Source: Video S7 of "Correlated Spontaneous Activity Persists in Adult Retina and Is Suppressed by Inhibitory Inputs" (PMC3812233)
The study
The developing retina produces spontaneous activity that spreads between cells as retinal waves, which stop around eye-opening. The authors ask what happens to the underlying circuitry, using patch-clamp recording and calcium imaging in wholemount mouse retina with drugs that block particular signals.

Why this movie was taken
It belongs to a set testing sodium channels, glutamate uptake and gap junctions. Here gap junctions are blocked with meclofenamic acid (MFA, 200 µM). The inhibitory receptor blockers strychnine, SR-95531 and TPMPA (SST) are probably also present, MFA being added after them, but the caption does not say so. Wild-type C57BL/6J retina, ganglion cell layer side, was loaded with the calcium dye Oregon Green BAPTA-1 AM. Single panel, 20× objective. Colour shows change in fluorescence from the initial frame (ΔF/F), apparently blue for low and red for high; isolated speckles may be camera noise. Analysis gave 12 ΔF/F frames per second; playback speed, exact age and scale are not given, and no clock is printed.

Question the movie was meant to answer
With gap junctions blocked, what does the calcium signal do across the field over time?

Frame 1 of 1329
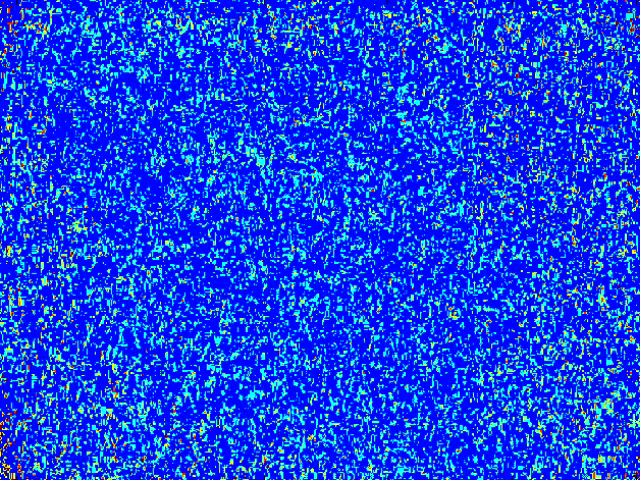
The ganglion cell layer is at rest here, or at least no group of cells is departing together from its starting calcium level. The layer holds ganglion cells, whose axons form the optic nerve, and displaced amacrine cells, including starburst cells. When these neurons depolarise, calcium enters through voltage-gated channels and Oregon Green BAPTA-1 brightens, so the dye reports spiking and synaptic drive indirectly and with a lag.

In developing retina, waves are carried first by acetylcholine from starburst cells and later by glutamate from bipolar cells, and they fade around eye-opening (PMC4861735). The captions of this set concern adult waves, which appear once inhibition is blocked with SST. Gap junctions, such as those linking AII amacrine cells to ON cone bipolar cells, could help synchronise neighbours. MFA should close them; if SST is also present, inhibition is removed too, leaving mainly chemical excitation. A travelling calcium front would then argue that coupling is dispensable, whereas silence would suggest it is needed, though MFA can have off-target effects.

The frame shows dense speckle over about a third of the field, without soma-sized active cells or a wavefront. The stronger speckle near the margins is probably noise where dye signal is weak. Because ΔF/F is a change from a reference, this map cannot reveal absolute resting calcium.

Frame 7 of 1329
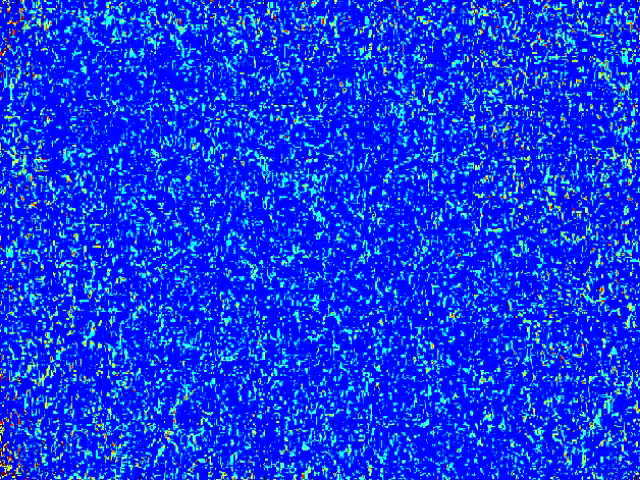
The ganglion cell layer stays quiet: no soma brightens and holds its signal, and no group of neighbours rises together, so the speckle has only reshuffled at the level of single pixels and thinned a little. Each ΔF/F map seems to be held or blended over at least three movie frames. At 12 maps per second, these six frames would then span no more than about a sixth of a second. That could catch the first rise of a strong burst, but it is very short beside the pauses between retinal waves, which in developing mouse retina last about a minute at the glutamatergic stage (PMC4861735).

The silence therefore says nothing yet about whether closing gap junctions stops waves. The network may simply be between events, its cells probably sitting below the threshold for joint firing, and sparse single spikes could be lost in this noise.

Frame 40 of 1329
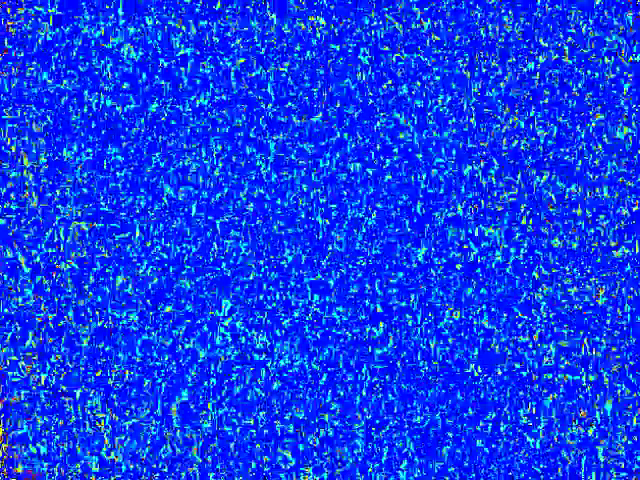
The ganglion cell layer remains quiet through these 33 frames, probably no more than about a second, with no soma holding a raised calcium level and no neighbouring group recruited. The speckle varies from frame to frame without a front or direction. One small curved trace toward the lower left recurs in place but neither grows nor spreads, so it is more likely an edge shifted slightly against the reference than a firing cell.

This stretch is still too short to say much. Glutamatergic waves in developing mouse retina travel at about 150 to 200 µm per second (PMC4861735), so a front already in the field should have moved visibly, but one due seconds later would be missed. The cells are therefore probably between events. Suppression by MFA would look the same, and only a longer silence, compared with activity before the drug, could separate them.

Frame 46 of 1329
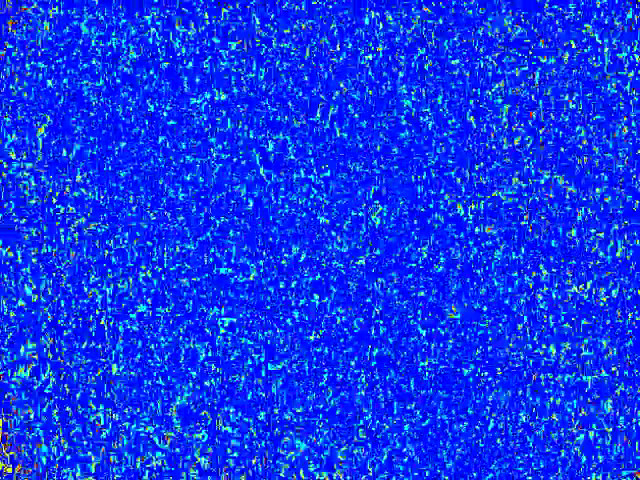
The ganglion cell layer is still quiet over these few maps, probably little more than a second into the recording. No soma starts a calcium rise that lasts from frame to frame, and no neighbours rise together; the denser speckle toward one side comes and goes like the rest of the noise.

Besides lacking a wave, the layer shows no scattered cells lighting up independently. That matters because, in other work, mouse retinas lacking connexin 36 still make waves but their ganglion cells fire more between them. If closing gap junctions with MFA had a similar effect, strong bursts in single cells might appear here as compact spots, as they do in the companion movie with TBOA, though isolated spikes would probably be lost at this noise level. The cells are probably still between events, but a direct damping of excitability by MFA would look the same.

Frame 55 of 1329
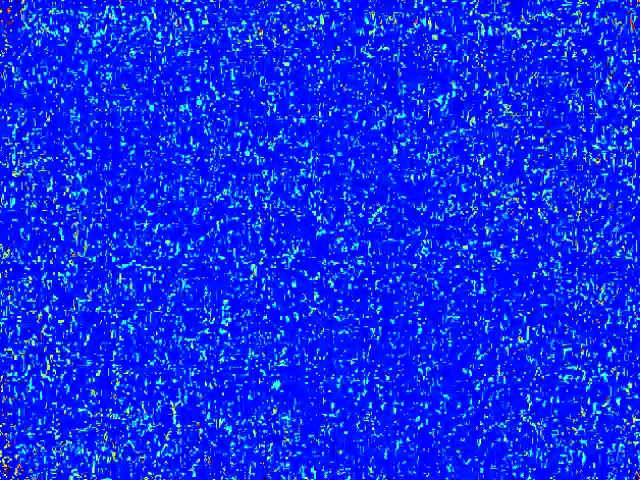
The ganglion cell layer stays at rest through these nine frames, probably about a quarter of a second, with no soma holding a calcium rise and no neighbours recruited. The speckle thins across the whole field at once, without a front or a soma pattern. That is more likely a change in noise or video compression than cells lowering their calcium together.

The small curved trace toward the lower left still sits in place without filling into a soma or spreading, which supports the earlier reading of a shifted edge rather than a firing cell. Oregon Green BAPTA-1 binds calcium tightly, so it is known to respond to modest rises from a low resting level; a strong burst shared by many cells should therefore show here. The second or two of quiet so far still fits an ordinary pause between waves, so the effect of closing gap junctions remains open.

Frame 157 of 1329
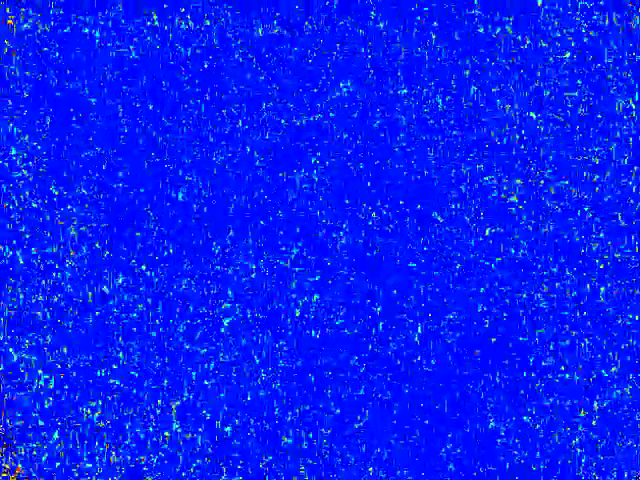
The ganglion cell layer stays at rest through these 102 frames, probably about three seconds at most. No soma fills in with raised calcium and no front crosses the tissue. A few short curved traces near the left edge stand out partway through and then fade, while the older one lower down persists. They look like thin outlines rather than filled cell bodies, so slight tissue movement against the reference probably explains them better than firing.

The speckle is sparser at the end, most of all in the middle of the field, but it fluctuates on the way and involves no particular cells; dye bleaching, noise and compression could all contribute. Between waves, the companion movie with TTX thins in the same way, so this change is not peculiar to MFA. Four or five seconds have now passed without shared excitation, still within a normal inter-wave pause, which does not yet show that MFA blocks waves.

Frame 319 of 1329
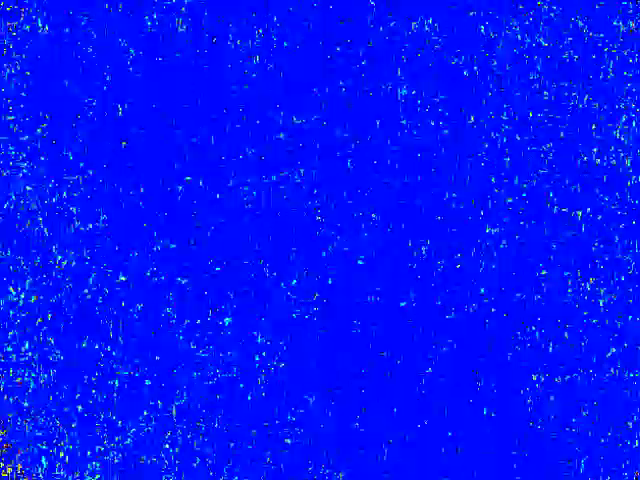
The ganglion cell layer stays at rest through these 162 frames, probably no more than about 4.5 seconds, with no soma holding a calcium rise and no front recruiting neighbours. Quiet has now lasted up to about nine seconds, still within the pauses commonly reported between retinal waves.

After a brief increase, the speckle thins over several seconds, most clearly in the middle of the field. Gradual dye bleaching could do this by lowering fluorescence below the reference; a slow fall in resting calcium is possible but cannot be separated from it here. Either way, the cells show no sign of a slow, shared calcium build-up, as might be expected if the drugs were steadily depolarising or injuring them. A falling baseline could, however, hide small transients.

The thin curved traces at lower left fluctuate in place, and the most persistent one stays strong while the speckle around it thins. Its fixed place and thin form still suggest a shifted edge rather than a firing cell.

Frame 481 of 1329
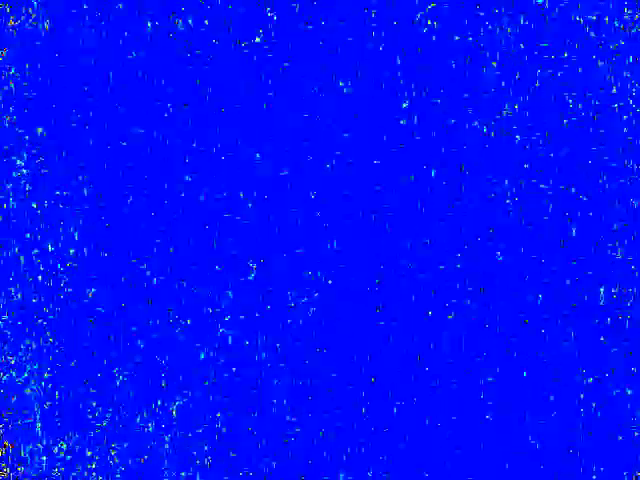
The ganglion cell layer stays at rest for another 162 frames: no soma holds a calcium rise, and no front recruits neighbours. Quiet has now lasted up to about 13 seconds. That begins to matter for a network freed from inhibition, if SST is present: in the companion movie with SST alone, calcium fronts repeatedly sweep the field. Developing retinas can pause for about a minute, however, so MFA's effect remains undecided.

The speckle keeps thinning unevenly, with brief partial returns that do not outline cells. This fits dye bleaching plus noise better than firing, though a falling baseline increasingly favours detection of large shared events over single-cell ones.

The short curved trace at lower left continues to outlast the surrounding speckle. Its fixed place and thin form still suggest a shifted edge, although a steady calcium rise in a small process cannot be excluded.

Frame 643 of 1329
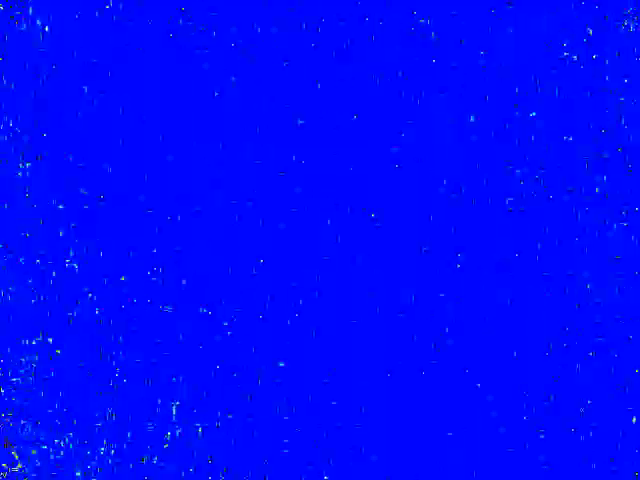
The ganglion cell layer stays at rest for another 162 frames, with no soma holding a calcium rise and no front recruiting neighbours. Quiet has now lasted up to about 18 seconds. In movie frames it has become slightly longer than the longest complete pause, about 600 frames, in the companion movie where TTX slows the waves without stopping them. Suppression by MFA therefore becomes somewhat more plausible without being shown, since playback need not match exactly.

If MFA is responsible, lost coupling is only one explanation. Closing gap junctions could stop AII amacrine and bipolar cells from pooling their depolarisation, leaving too little synchronous glutamate release to recruit ganglion cells. In other work, however, meclofenamic acid also modulates Kv7 potassium channels (PMC4548307); opening them would hold neurons below spike threshold directly.

The speckle falls, partly returns and falls again without outlining cells, and remains densest at the lower-left margin, as expected from noise over a bleaching baseline. The short trace nearby fades and returns in place, weakening the case for a steady calcium rise in a small process.

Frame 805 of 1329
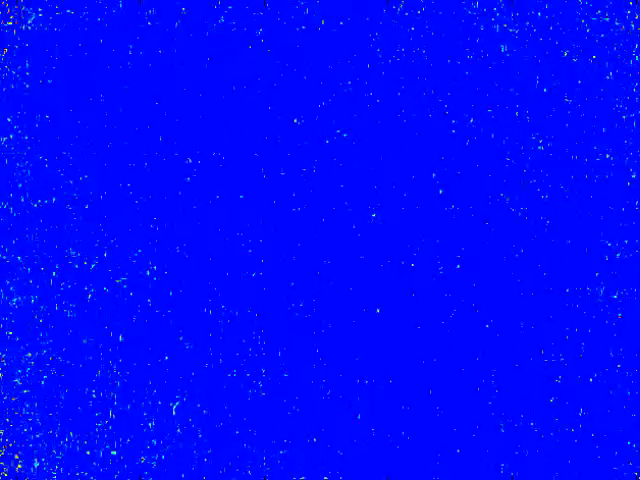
The ganglion cell layer remains at rest for another 162 frames, bringing the quiet to about 22 seconds at most. No soma fills in with raised calcium, and no local cluster of neighbours fires that might mark a wave starting and failing to spread; such local patches are plain in the companion movie with TBOA. The network therefore shows no sign of ignition, not merely of propagation. In other work, MFA reduces the spontaneous ganglion cell firing of degenerating retina, which is thought to arise in AII amacrine cells and spread through gap junctions (PMC4548307). A similar loss of drive is possible here, but a long inter-wave pause is not excluded.

The speckle becomes finer and denser after the midpoint, mainly toward the margins, without outlining cells, so noise or compression explains it better than scattered firing. The short trace at lower left drops out only momentarily, so its earlier fading is weak evidence against a steady calcium rise in a small process, although a shifted edge remains likelier.

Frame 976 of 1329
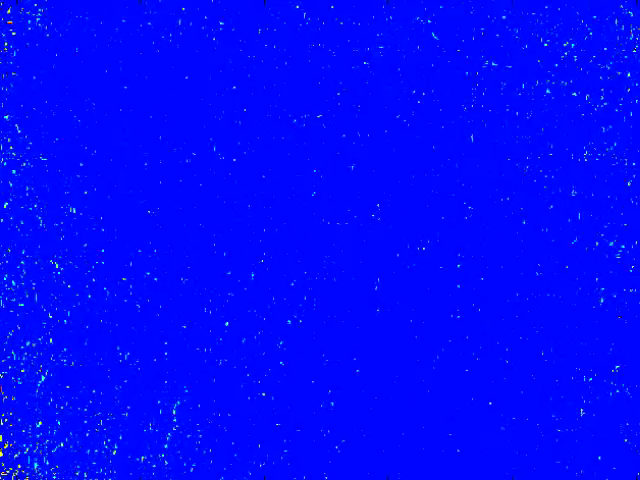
The ganglion cell layer is still at rest, up to about 27 seconds into the recording. No soma fills in with raised calcium and no group of neighbours is active anywhere in this stretch. Even allowing for slower playback here, the silence now exceeds the complete pauses between waves in the companion movie with TTX, so an ordinary pause is a less comfortable explanation.

The retina's age also limits what this silence means. Waves normally stop around eye-opening, and the captions of this set describe adult retina, where another companion movie without blockers shows no correlated activity. Without SST on board the tissue would be expected to be quiet, MFA or not. The decisive control is therefore the same tissue in SST before MFA was added.

The short trace at lower left looks longer at times and persists, and a second thin curve now appears nearer the left margin. Several thin outlines without active somata fit slight tissue movement along vessels or axon bundles better than firing.

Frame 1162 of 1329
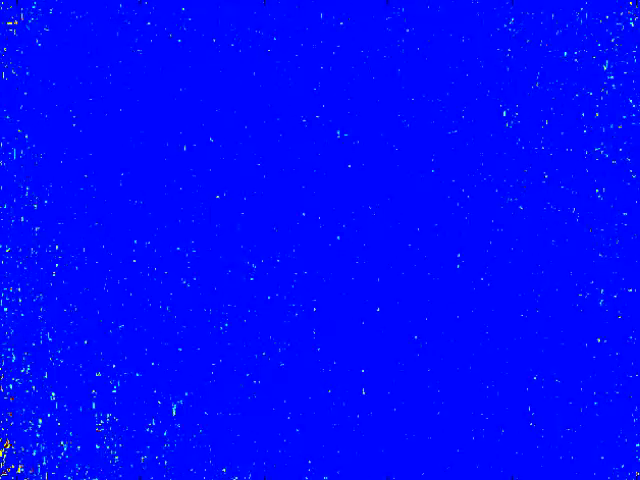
The ganglion cell layer is again at rest, up to about 32 seconds into the recording, with no soma filled with raised calcium and no group of neighbours active at any point since the last view. A wave or a local patch of the size seen in the companion movies would not have been missed, though isolated spikes could have been.

The long quiet makes suppression by MFA more plausible, but it is still shorter than the minute or so between waves in developing retina. The movie also does not show that these neurons can still respond: recovery after MFA washout, or a calcium rise to applied glutamate or high potassium, would separate a silenced circuit from unhealthy or poorly loaded cells. MFA is known to affect cell health after long exposures (PMC9988258).

The short trace at lower left persists, but the second curve near the margin is gone, so it was weak support for shifted edges. A denser patch between them mixes high and low pixels without a soma outline, which suggests noise more than firing.

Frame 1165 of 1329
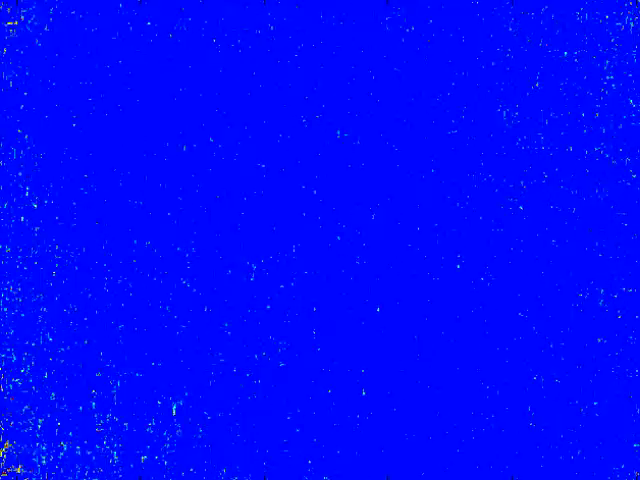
The ganglion cell layer shows no new activity over these three frames, which seem to carry largely the same ΔF/F map. No soma begins a calcium rise and no neighbours brighten together, but with so little fresh information this adds nothing to the case that MFA suppresses waves and could not have caught a burst.

Faint speckle becomes somewhat denser near the lower-left margin without outlining a cell or advancing as a front. Many of the stronger points, including the short trace and the denser patch, stay in the same places, as expected if one map is held, or blended into the next, across both frames. They should not be read as a group of small processes holding raised calcium.

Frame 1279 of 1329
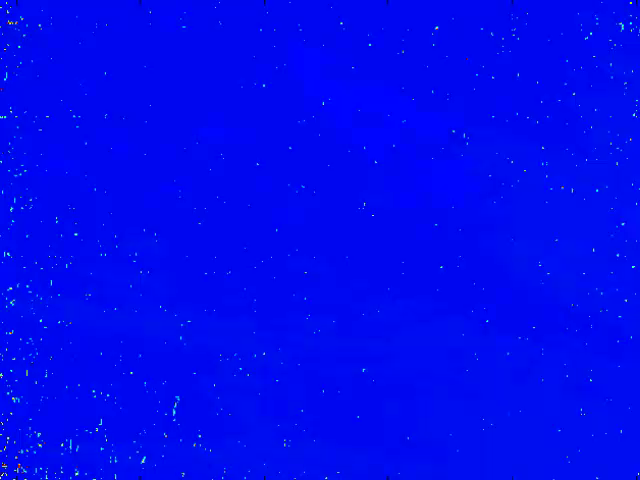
The ganglion cell layer is still at rest, up to about 36 seconds into the recording, with no soma filled with raised calcium and no neighbours active together at any point since the last view. The faint, blocky pale shift at the end appears across the whole field at once, without a front, so it is an image effect and not a shared calcium rise.

One field adds another limit, because waves can start elsewhere and stop before reaching it. That is less of an escape here than it might be: at the same magnification, waves repeatedly cross or fill the field in the companion movies with SST or TTX, and local ones enter it with TBOA. Suppression by MFA is therefore increasingly plausible, but one quiet patch cannot show that the whole retina has stopped.

The short trace at lower left persists while the denser patch beside it has largely dispersed, so the patch was noise. Much of the fainter average pattern of specks keeps the same positions over long stretches. A fixed mismatch with the reference explains that better than cells with steadily raised calcium.

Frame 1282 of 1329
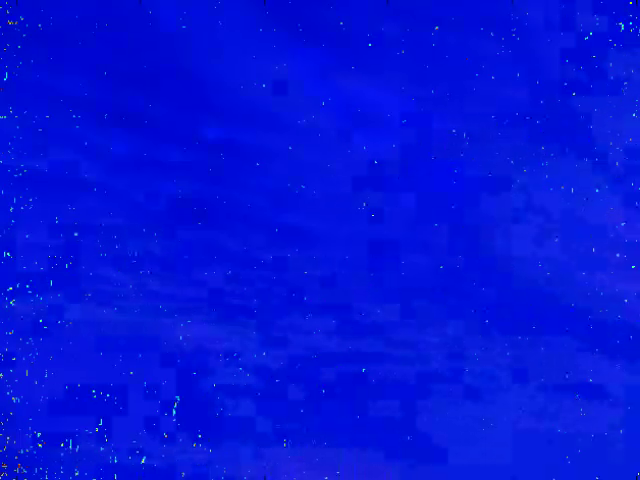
The ganglion cell layer shows no identifiable calcium event here, although the background becomes mottled across the whole field within three frames. A retinal wave would recruit neighbours in sequence and, at speeds known from other work, could cover only a small distance in that time. Here streaks and square blocks appear everywhere at once, without filling somata or forming a front, and some tints lie off the apparent ΔF/F scale. The existing speckle, including the short trace at lower left, stays in place and pales. The movie is therefore probably starting to blend into another image, with compression adding the blocks.

The faint shift at frame 1279 was probably the start of this blend. Since the speckle beneath is not being refreshed, these frames should not count as further silence under MFA, nor as recovery from it.

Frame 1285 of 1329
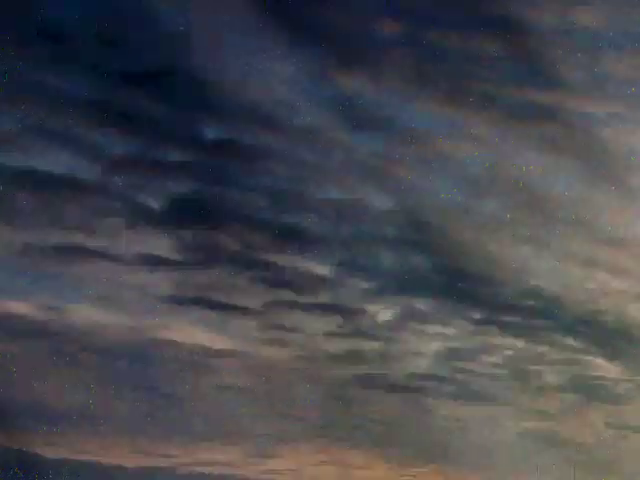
The ganglion cell layer is not on view: the ΔF/F map has given way to what looks like a photograph of a clouded sky, with only faint remnants of the old speckle. Nothing here can be read as calcium, so the broad streaks are neither a wave nor cells recovering from MFA. This confirms the blend suspected at frame 1282.

Up to this picture the retina showed no wave and no local cluster in some 1,280 movie frames, probably no more than about 36 seconds. That is what would be expected if ganglion cells lost their shared excitatory drive once MFA closed gap junctions, perhaps between AII amacrine and bipolar cells; in developing retina, blocking gap junctions with drugs also stops glutamatergic waves (PMC4861735). A long inter-wave pause, direct damping by MFA or poor cell health remain possible without the pre-MFA and washout recordings.

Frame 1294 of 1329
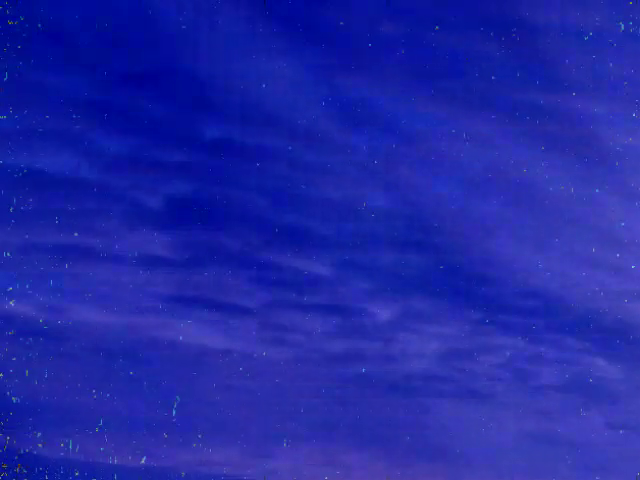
The ganglion cell layer is back in view beneath the fading picture, and no soma is filled with raised calcium and no group of neighbours is active. The returning speckle, densest at the left margin, and the short lower-left trace lie where they did just before the sky picture. The same ΔF/F map therefore seems to have been held while the picture covered it, so this view adds neither silence nor activity to the record.

The broad pale streaks match the sky picture, so they are its leftover imprint and not a wave or a shared calcium rise. Whether the cells stayed quiet behind it cannot be judged from this image, and the case that MFA suppresses waves by closing gap junctions is unchanged.

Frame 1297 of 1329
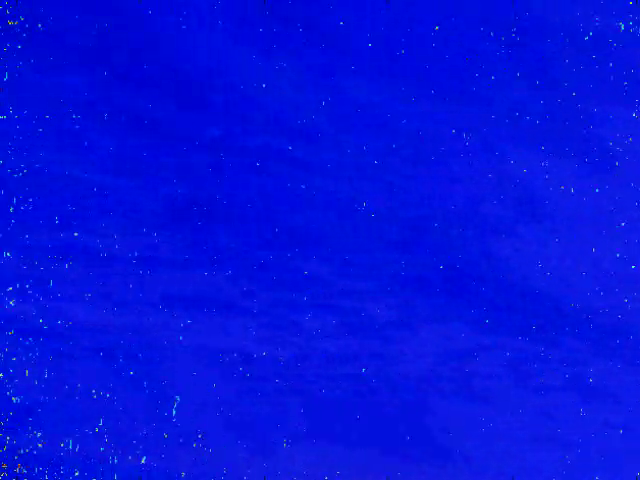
The ganglion cell layer still shows no activity as the sky picture fades almost completely over these three frames. The uncovered tissue has no soma filled with raised calcium, no wavefront and no decaying patch of neighbours. The pale streaks weaken everywhere together, so they were not calcium recovering in cells, and no diffuse signal is left beneath them.

The remaining speckle, including the short lower-left trace, matches the map from just before the picture almost point for point, far more closely than maps a few tens of frames apart match each other. It is therefore a held image rather than a running recording. The case that MFA suppresses waves still rests on the frames before the overlay, and is unchanged.

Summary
In the developing retina, chemical transmission excites ganglion cells, inhibition shapes the spread of waves, and gap junctions can help neighbours fire together. The captions of this set concern adult retina, where blocking inhibition with SST unmasks waves. Depolarised cells admit calcium, which Oregon Green BAPTA-1 reports. MFA should close the junctions; if SST is present, mainly chemical excitation remains.

From the start to frame 1276, the ganglion cell layer stayed at rest in every third frame examined: no local cluster, no travelling front and no cell that brightened and held its signal. Each ΔF/F map is held or blended over at least three movie frames, so at 12 maps per second this is probably 20 to 36 seconds of recording. Positive speckle fell from about a third of the field to below 1% by around frame 500, fastest in the centre, and then stayed low. Bleaching and noise explain this better than a coordinated cellular change.

Around frames 1279–1297 a sky-like picture covered a held map, so I count neither activity nor silence there. From frame 1300 to the end, changing maps return and the layer is still quiet.

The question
With gap junctions blocked, the calcium signal shows no organised rise. The movie answers this clearly for waves and local patches, with frames 55, 805 and 1276 representative. In the companion movies, waves are unmistakable: they fill the field with TTX, in the same display and at pauses of about 430 to 600 movie frames, and smaller patches cross it with TBOA. The silence here outlasts those pauses. Single spikes could still be lost in noise or under the falling baseline.

It answers only partly whether MFA stops waves. The quiet fits lost coupling and agrees with the companion movie in which MFA applied before SST prevents waves, which is equally silent. It also fits direct damping of excitability, poor cell health or, less comfortably, a long pause. The same field in SST before MFA and after washout is needed.

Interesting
First, neither single cells nor local clusters visibly fired. In developing retina, blocking gap junctions with drugs stops glutamatergic waves, yet waves persist when bipolar-cell connexins are deleted, perhaps through compensation (PMC4861735). MFA may also damp neurons beyond closing junctions, since it modulates Kv7 channels (PMC4548307). Confidence in that is low. Patch recordings in MFA with and without the Kv7 blocker XE991, and in connexin 36 knockouts, would test it.

Second, positive ΔF/F pixels became sparser early on. Similar thinning occurs with TTX between waves and with MFA given before SST, so it does not require that waves be lost. Bleaching is likeliest; a slow fall in resting calcium is possible, with low confidence. Ratiometric dye, or varied illumination with and without MFA, would separate them.

Third, a thin trace at lower left keeps its place in every stretch and slowly weakens. That argues against a growing calcium rise and fits a fixed mismatch with the reference, perhaps at a vessel or axon-bundle edge. I am confident that it recurs, but not what it is. Raw fluorescence, motion correction and vessel or axon labelling would decide.

